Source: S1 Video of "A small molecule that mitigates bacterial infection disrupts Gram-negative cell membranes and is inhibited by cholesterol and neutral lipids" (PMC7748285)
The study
The authors test what a small molecule, JD1, does to the bacterium Salmonella Typhimurium in broth, inside cultured mammalian cells and in mice.

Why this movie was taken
It is the control for live imaging of infected cells given a range of JD1 doses. RAW 264.7 mouse macrophage-like cells were infected with Salmonella strain SL1344 carrying a chromosomal sifB::gfp reporter, at about 30 bacteria per cell. Gentamicin, added 45 min after infection and kept in the medium, limits bacteria outside the cells. These cells received only the solvent, DMSO (0.4%), and no JD1. Green is GFP made by the bacteria; the host cells carry no stated dye and appear in grey, apparently by transmitted light. Single panel; spinning-disk-type confocal, 40x, five z-positions over 15 µm, GFP shown as a maximum projection. One frame every 30 min; the printed clock starts at 0.0 hours, when DMSO was added, about 1.5 to 2 h after infection. Scale bar 20 µm.

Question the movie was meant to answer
In solvent-treated macrophages, does the bacterial GFP signal change over the recording, when, and in which cells or places?

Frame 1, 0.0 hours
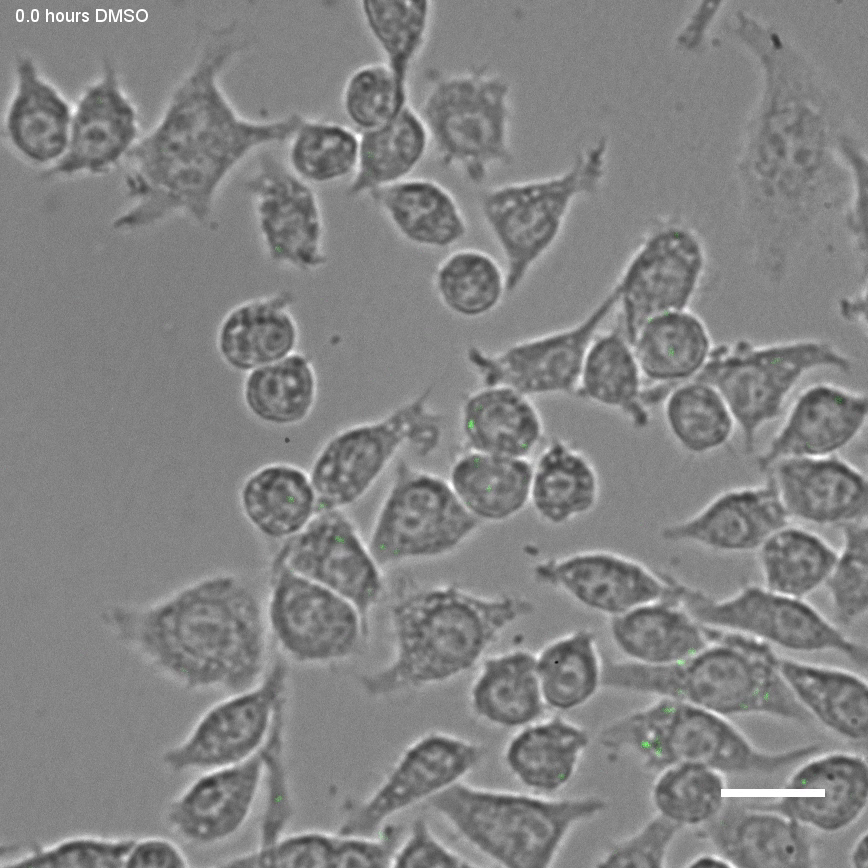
The system is a macrophage culture a couple of hours after it has taken up Salmonella. Engulfed bacteria sit in a phagosome that the cell acidifies and would normally mature into a killing compartment. From other work, Salmonella senses the acid and scarce nutrients there and switches on its SPI-2 genes, whose secreted effectors, SifB among them, help remodel the vacuole into a niche where it can replicate. The sifB::gfp reporter therefore shows bacteria that have turned on this intracellular programme. Rising GFP could mean stronger expression, more bacteria, or both. With only DMSO added, the movie asks how far infection proceeds when macrophage defences act without JD1.

Infection is at an early, low-signal stage. Most macrophages show no clear GFP, although silent bacteria could be inside them. A few hold small, dim puncta, most clearly two spread neighbours, one with a cluster in the cytoplasm beside its nucleus, near refractile vesicles. This fits a few bacteria in vacuoles just beginning to express sifB; the faintest specks could be background. The host cells look intact: many are spread with processes and visible nuclei, others are compact and rounded but smooth-edged, so there is no sign yet of widespread death.

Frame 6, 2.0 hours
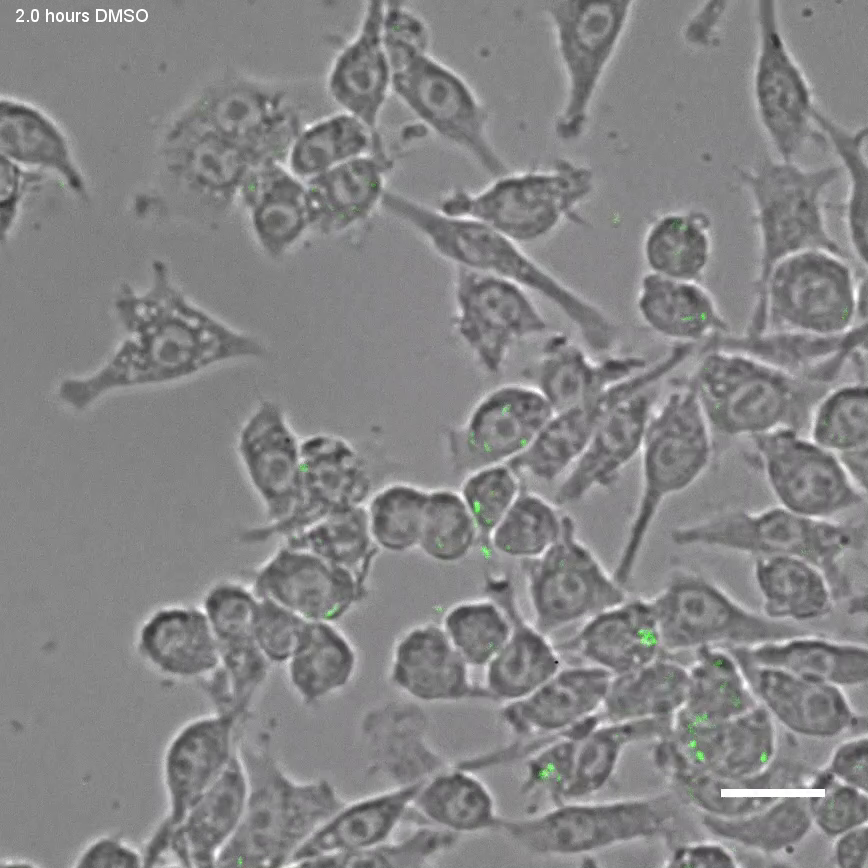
Salmonella is switching on its intracellular programme more strongly, but only in a minority of macrophages. In one cell of the crowded region, faint sifB::gfp puncta give way by the 1-hour label to a bright focus at the cell's edge. That focus persists and by 2 hours is a broader, granular cluster. Nearby, a large cell or overlapping pair holds many scattered puncta, probably bacteria in several separate vacuoles.

In other work, acidified vacuoles induce SPI-2 genes within hours and replication follows, so stronger expression probably explains much of the early rise. The widening cluster could also reflect division or gathering of vacuoles; single bacteria cannot be counted here. Dark neighbours may be uninfected, or hold killed or silent bacteria.

The host cells stay active, crawling and changing shape. One spread macrophage without clear GFP rounds up and becomes two cells, consistent with mitosis. A few puncta lie between or away from cell bodies, perhaps in thin processes or outside cells.

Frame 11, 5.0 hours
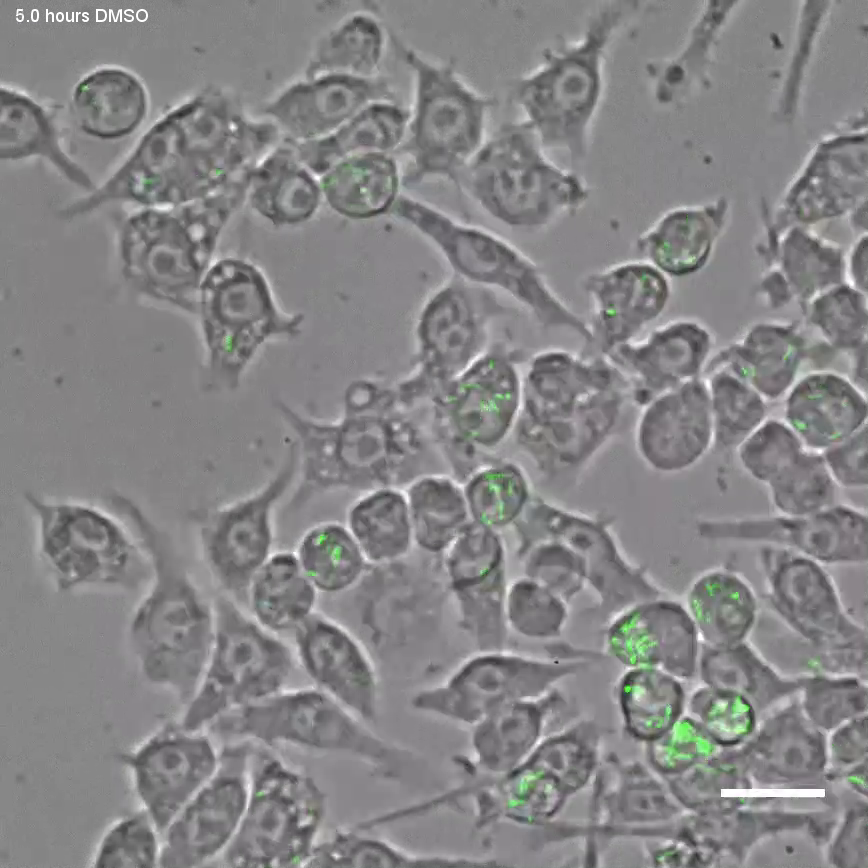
Salmonella now appears to be multiplying inside some macrophages, rather than only raising sifB expression. The cell that held one compact focus at 2 hours carries scattered puncta by about 3 hours, and by the 4-hour labels GFP-positive bacteria lie through much of its cytoplasm. At 5 hours the host is large and rounded, about 16 µm across, with its bacteria crowded into one half. Signal spreading through the cell as it brightens suggests more bacteria, probably in vacuoles that split or separate as they divide, though stronger expression must still contribute. The gain is steepest late, about 6 to 7 hours after infection, which fits the lag before replication reported in other macrophage studies.

Outcomes differ between cells: a cluster of neighbours becomes heavily loaded, others gain modest puncta, and many stay dark. With gentamicin present, newly visible cells more likely held dim bacteria earlier than caught new ones. The large "cell or pair" noted earlier now looks like separate, rounded cells.

Several heavily loaded hosts are round, and the brightest mass lacks a clear cell outline. That could mean host stress, but overlap or loosened attachment could explain it, as could approaching division in the largest; dark cells round up too.

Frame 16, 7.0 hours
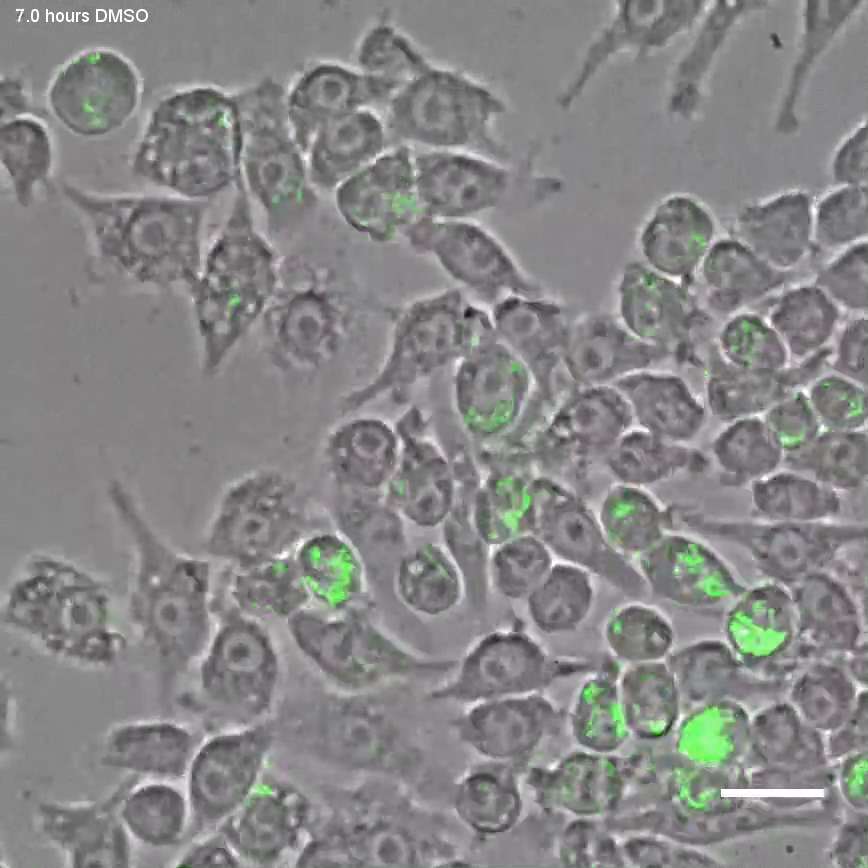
Salmonella keeps multiplying, but most of the gain is in hosts that already carried it, so infection is becoming more uneven. The brightest mass grows steadily until signal fills nearly a whole rounded macrophage, which answers the earlier doubt about its outline. A loaded neighbour moves away as its scattered patches merge into a dense mass beside a GFP-poor area, and a rounded cell in the row that held a few puncta gains a large patch. Stronger sifB expression alone would not readily fill so much cytoplasm, so replication probably dominates, though the densest signal is too saturated to judge growth there.

Heavy infection has not clearly killed these hosts. The large, rounded host with bacteria crowded into one half gives way within half an hour to two adjoining cells that both carry bacteria, so it probably divided and shared them. Another rounded, GFP-positive macrophage flattens and elongates with its nucleus still visible, so rounding alone was not a sign of death. Other infected cells keep only modest puncta and many stay dark, as expected if vacuoles differ in permissiveness, with some bacteria restrained, non-growing or killed.

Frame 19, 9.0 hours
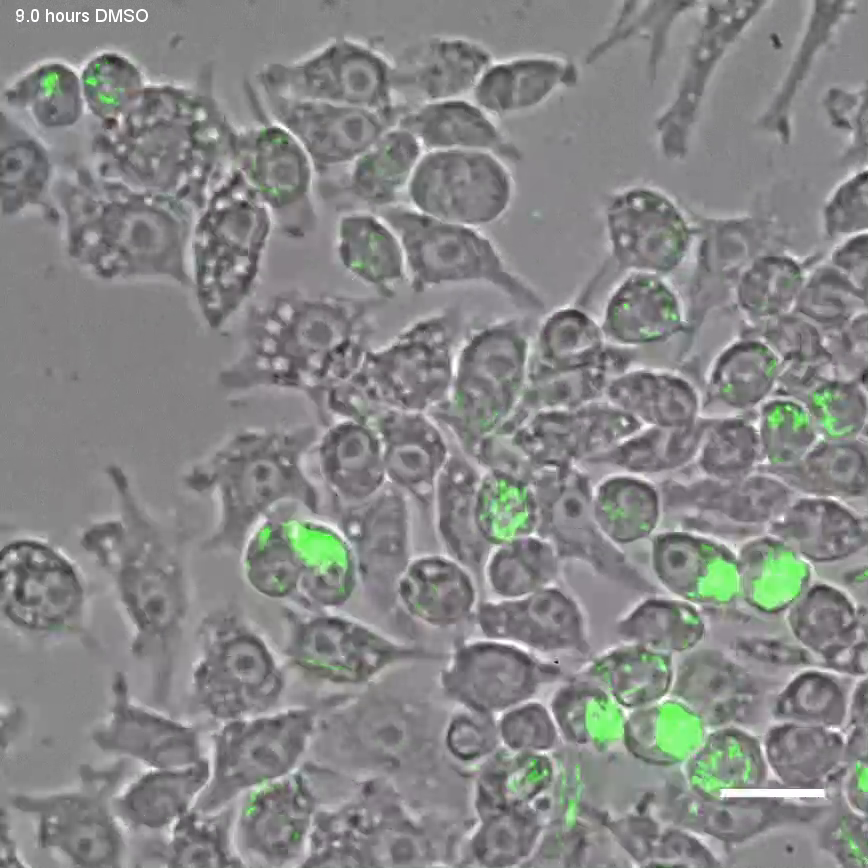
Salmonella keeps multiplying in the heavily loaded macrophages, and its scattered groups are now gathering into dense masses. In an elongated host, strands of GFP-positive bacteria collapse into one compact mass beside a clear nucleus. A second host's peripheral patches do the same, and two other hosts gain large masses. Vacuoles crowding near the nucleus could explain this, as host transport along microtubules positions Salmonella vacuoles in other work, but bacteria packing a shared compartment is also possible. Saturation hides growth in the brightest cells.

Host division also spreads infection. By the first 8-hour label, one large, rounded, GFP-positive macrophage has become two smaller cells, each carrying bacteria that brighten by 9 hours. Half an hour after that division, a second large GFP-positive host is replaced by two small, round cells, both with bacteria. These infections are inherited, so newly positive cells need not mean reinfection, and the first host's earlier rounding was probably mitotic.

Control is not lost everywhere: one rounded host's patches fade to dim puncta, through killing, lower expression or bacteria shifting out of the imaged depth. Several GFP-poor macrophages accumulate refractile vesicles, of unknown identity.

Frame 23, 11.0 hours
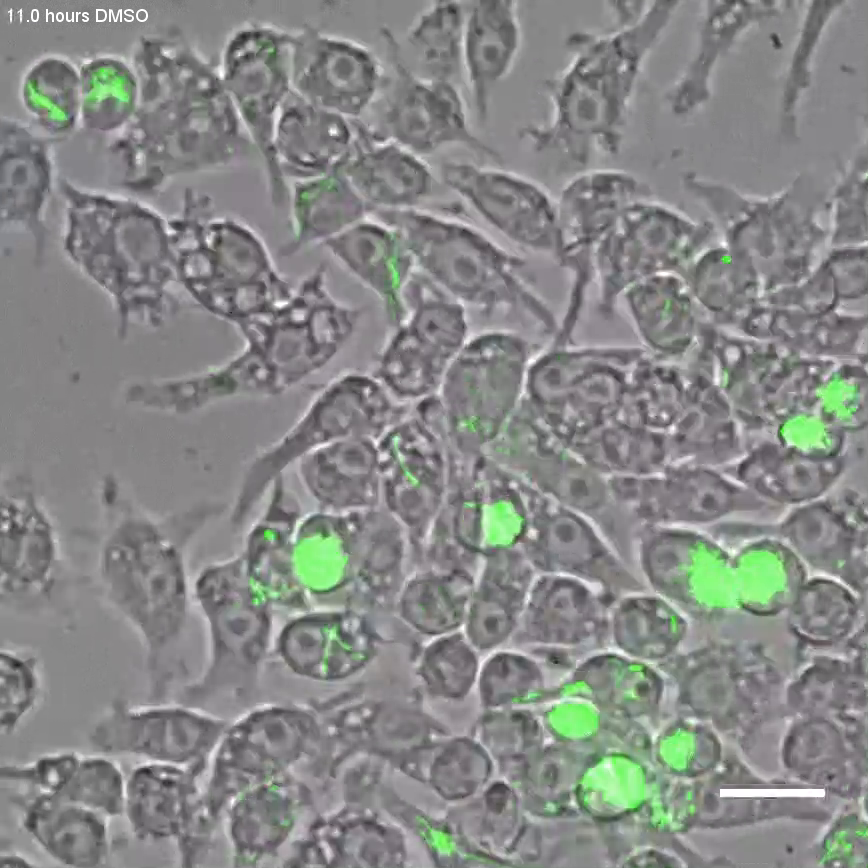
Salmonella now packs into single dense masses in most of the heavily infected macrophages. Two neighbours with lacy, scattered sifB::gfp signal at 9 hours, and a third granular host, each condense theirs over the interval, pushing the bacteria beside a GFP-poor area. This repeats the earlier gathering, so it looks like a common late stage, probably combining growth with vacuole clustering. In the densest cells, saturation hides how much of each contributes.

Most loaded hosts keep an intact outline, so they tolerate this burden, but one rounded macrophage fills almost completely and its nucleus is no longer visible. It may be failing, though no lysis is seen.

Modestly infected cells instead develop thin strands. In one host a straight strand reaches about 13 µm by 10 hours, then looks bent and finally branched, with arms of about 9 µm. Because the GFP is bacterial, these are probably chains of bacteria, perhaps along microtubules, or filamentous bacteria, which other work reports in stressed Salmonella inside macrophages; the branching could be several of either overlapping in projection. Many macrophages stay dark.

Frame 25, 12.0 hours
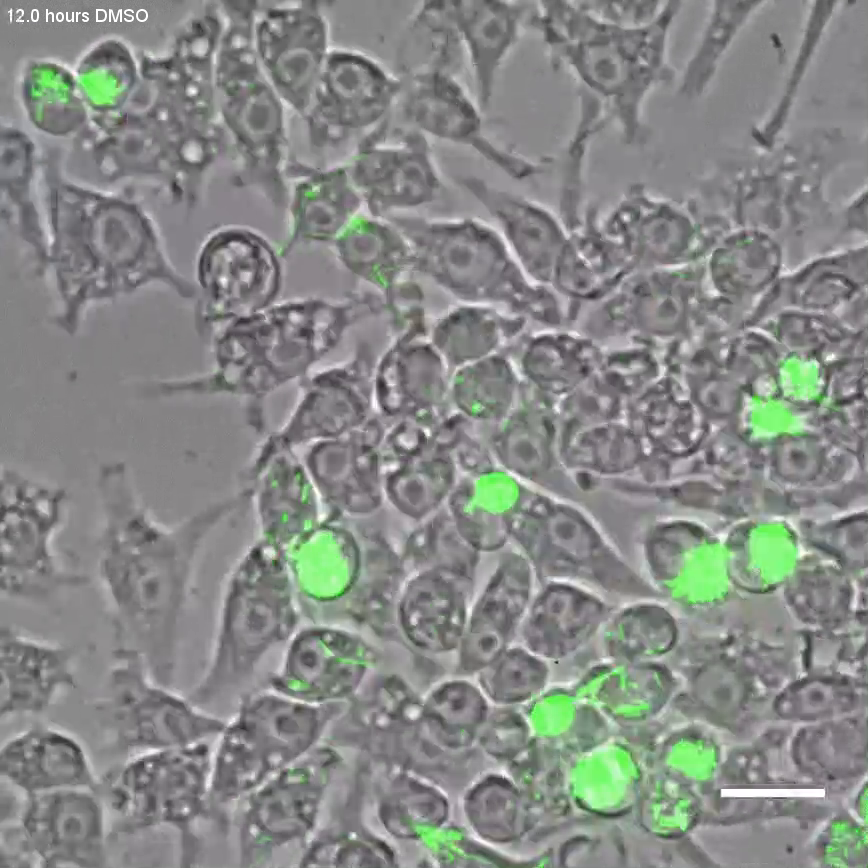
Salmonella's gains now come mainly outside the established dense masses, in moderately infected hosts. The dense masses in heavily loaded hosts widen by only about 14% together over this hour, most of it in the smaller ones, while total GFP-positive area rises about 20%. Space or nutrients may limit growth in the largest, though saturation could hide more. One host holding patches beside a packed neighbour fills with GFP-positive rods and strands, consistent with continued replication.

The branched strands in another host become scattered pieces within half an hour, but half an hour later a straight strand of about 10 µm lies in that cell beside a compact patch. Separate bacteria or short chains moved by the host could regroup this way; long filaments bending between the widely spaced imaged planes could also look broken.

The packed macrophage I suggested might be failing still reshapes: its signal draws into an elongated mass, leaving GFP-poor cytoplasm, then fills a round outline again. That weakens the idea of imminent death.

A large, faintly positive macrophage rounds up and becomes two cells, with puncta mostly in one, so division probably shares bacteria unequally. A vesicle-rich, GFP-poor macrophage contracts into a dark-edged sphere, which could be death or mitotic rounding.

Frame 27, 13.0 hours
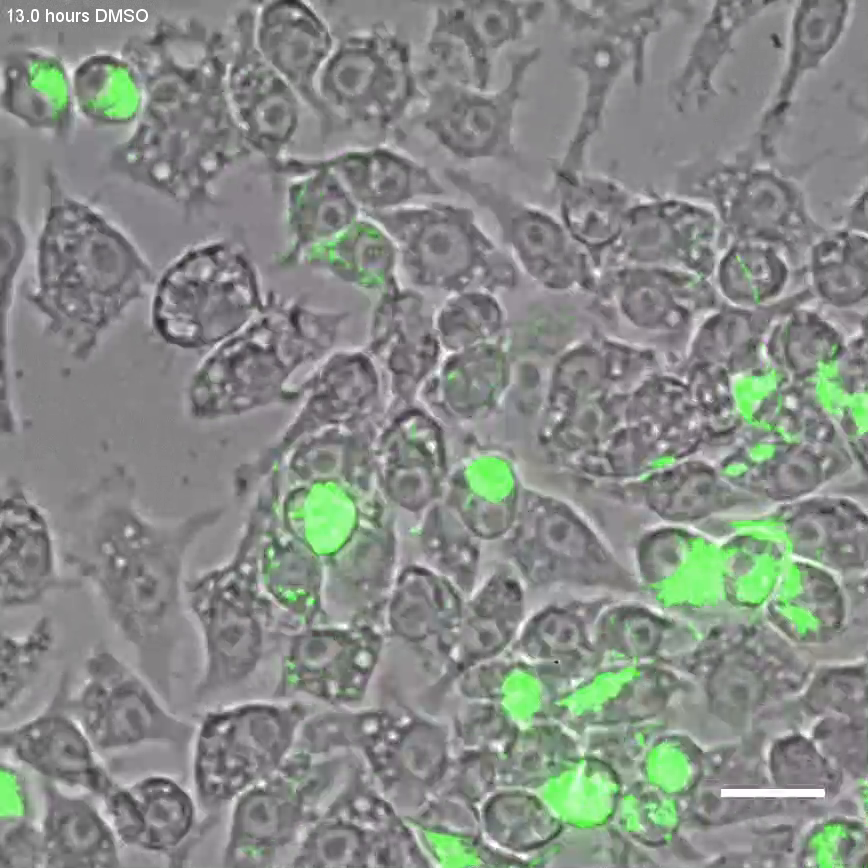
Salmonella's late spread between cells now comes partly from redistribution of existing bacteria. Within one half-hour step, the rounded, packed host beside another loaded cell keeps its outline and a mass, but a strand of signal appears along its upper side and patches appear in or on a macrophage that was already touching it and dark. No additional cell appears there, so host division is an unlikely cause. GFP-positive area at this site rises by more than half in that step, too fast for bacterial growth alone. Bacteria leaving the packed host, a dense clump spreading out, or bacteria carried in from just outside the field are all possible. In the second half of the interval, two nearby dense masses loosen and separate, and compact patches appear along adjacent macrophages. Those could lie in stretched host processes, or be bacteria released and taken up; no lysis is visible.

Elsewhere gathering continues, as the host that filled with rods and strands condenses them into one elongated mass.

The vesicle-rich, GFP-poor sphere spread out again, then rounded into a larger, dark-edged cell without dividing, so neither death nor mitosis explains its earlier contraction well.

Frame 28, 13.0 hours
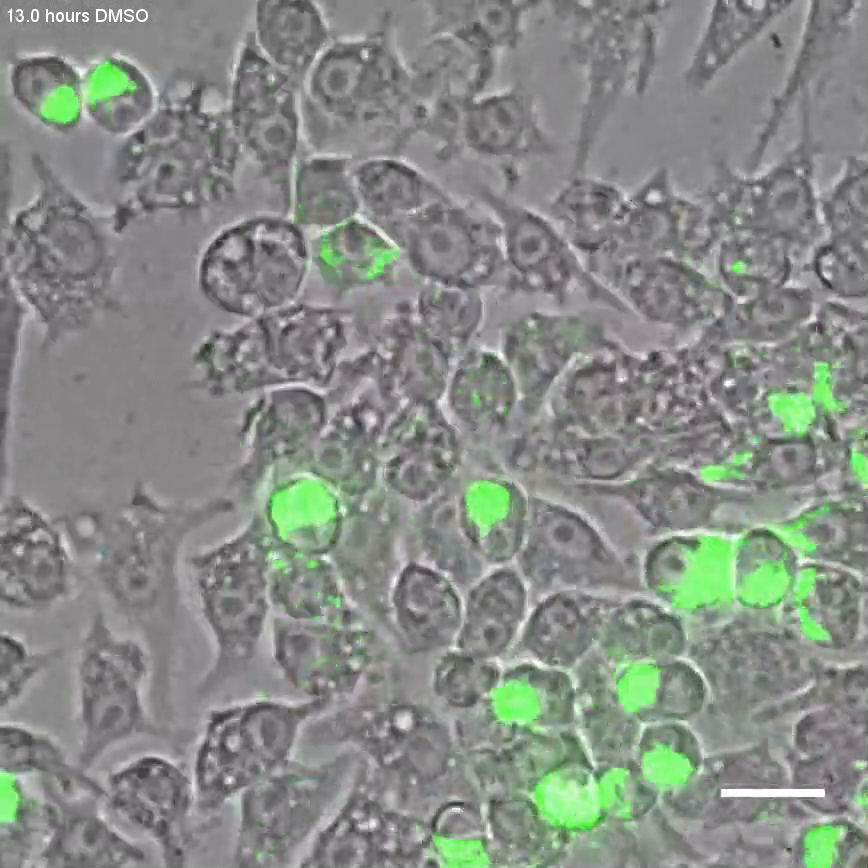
Salmonella gathers further inside its hosts, with little sign of net growth over what is probably a single half-hour step, since the printed clock has not advanced. The elongated mass noted last time becomes a compact block beside GFP-poor cytoplasm in a rounded macrophage, and a nearby ring-like set of patches also condenses. Half an hour allows roughly one bacterial division at most, so vacuole movement or host reshaping is more likely than growth.

In a lightly infected cell, a strand about 10 µm long is replaced by one small focus. That fits a short chain drawn together, though a filament turned end-on would look similar.

Around the recently redistributed burden, a sharp border now separates two loaded hosts, while the former strand lies along a third macrophage and patches hug a fourth. Bacteria in stretched, overlapping processes or transferred to these neighbours would both fit. Loaded hosts and the vesicle-rich cell stay intact.

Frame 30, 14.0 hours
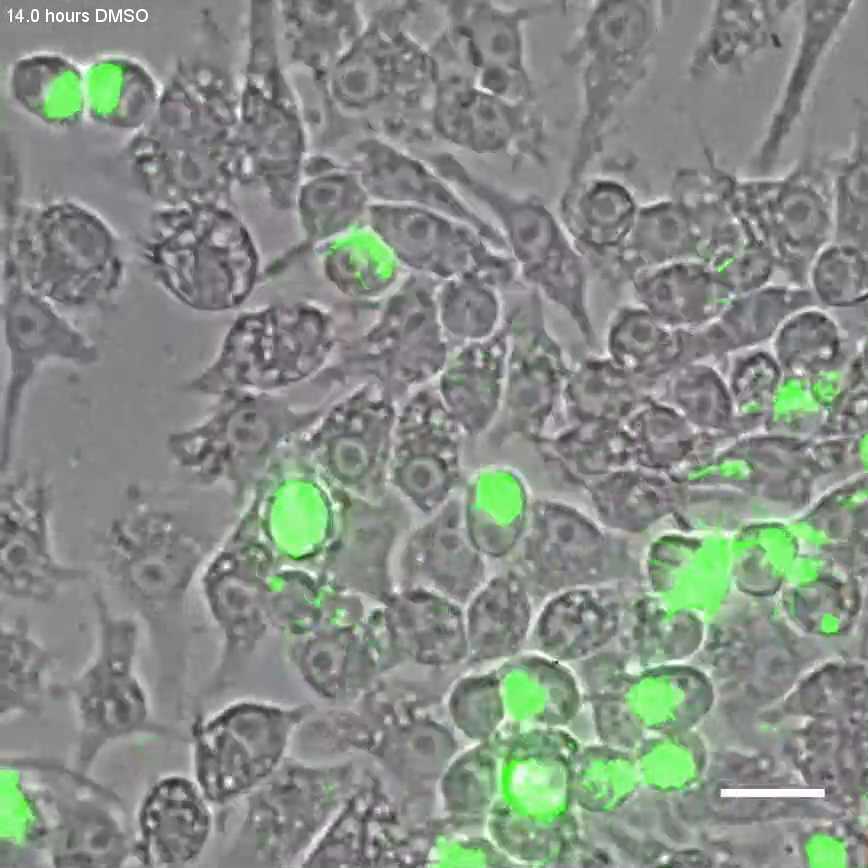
Salmonella's late rise in GFP now combines continued filling of loaded hosts with reversible rearrangement. The rounded host that kept a GFP-poor gap at one side is now almost filled, and the nearby host's block swells into a larger oval, consistent with growth, though flattening or reorientation could add area.

In the redistributed cluster, bacteria curve around one macrophage's nuclear region within half an hour, then give way to a compact focus and a mass at the border with its neighbour. That places at least some inside this host, weakening the idea of overlapping processes. The neighbour's mass also shifts around a GFP-poor, probably nuclear, region; transport or host reshaping fits such speed better than growth.

The lacy host gathers its signal to one side as it rounds. The small focus gives way to a thin strand about 13 µm long, then short pieces. A loose chain would do this, but a bent filament turning through the widely spaced imaged planes could also look like a focus, a strand or pieces. One heavily loaded host becomes strikingly refractile, possibly failing or simply rounding; no lysis is visible.

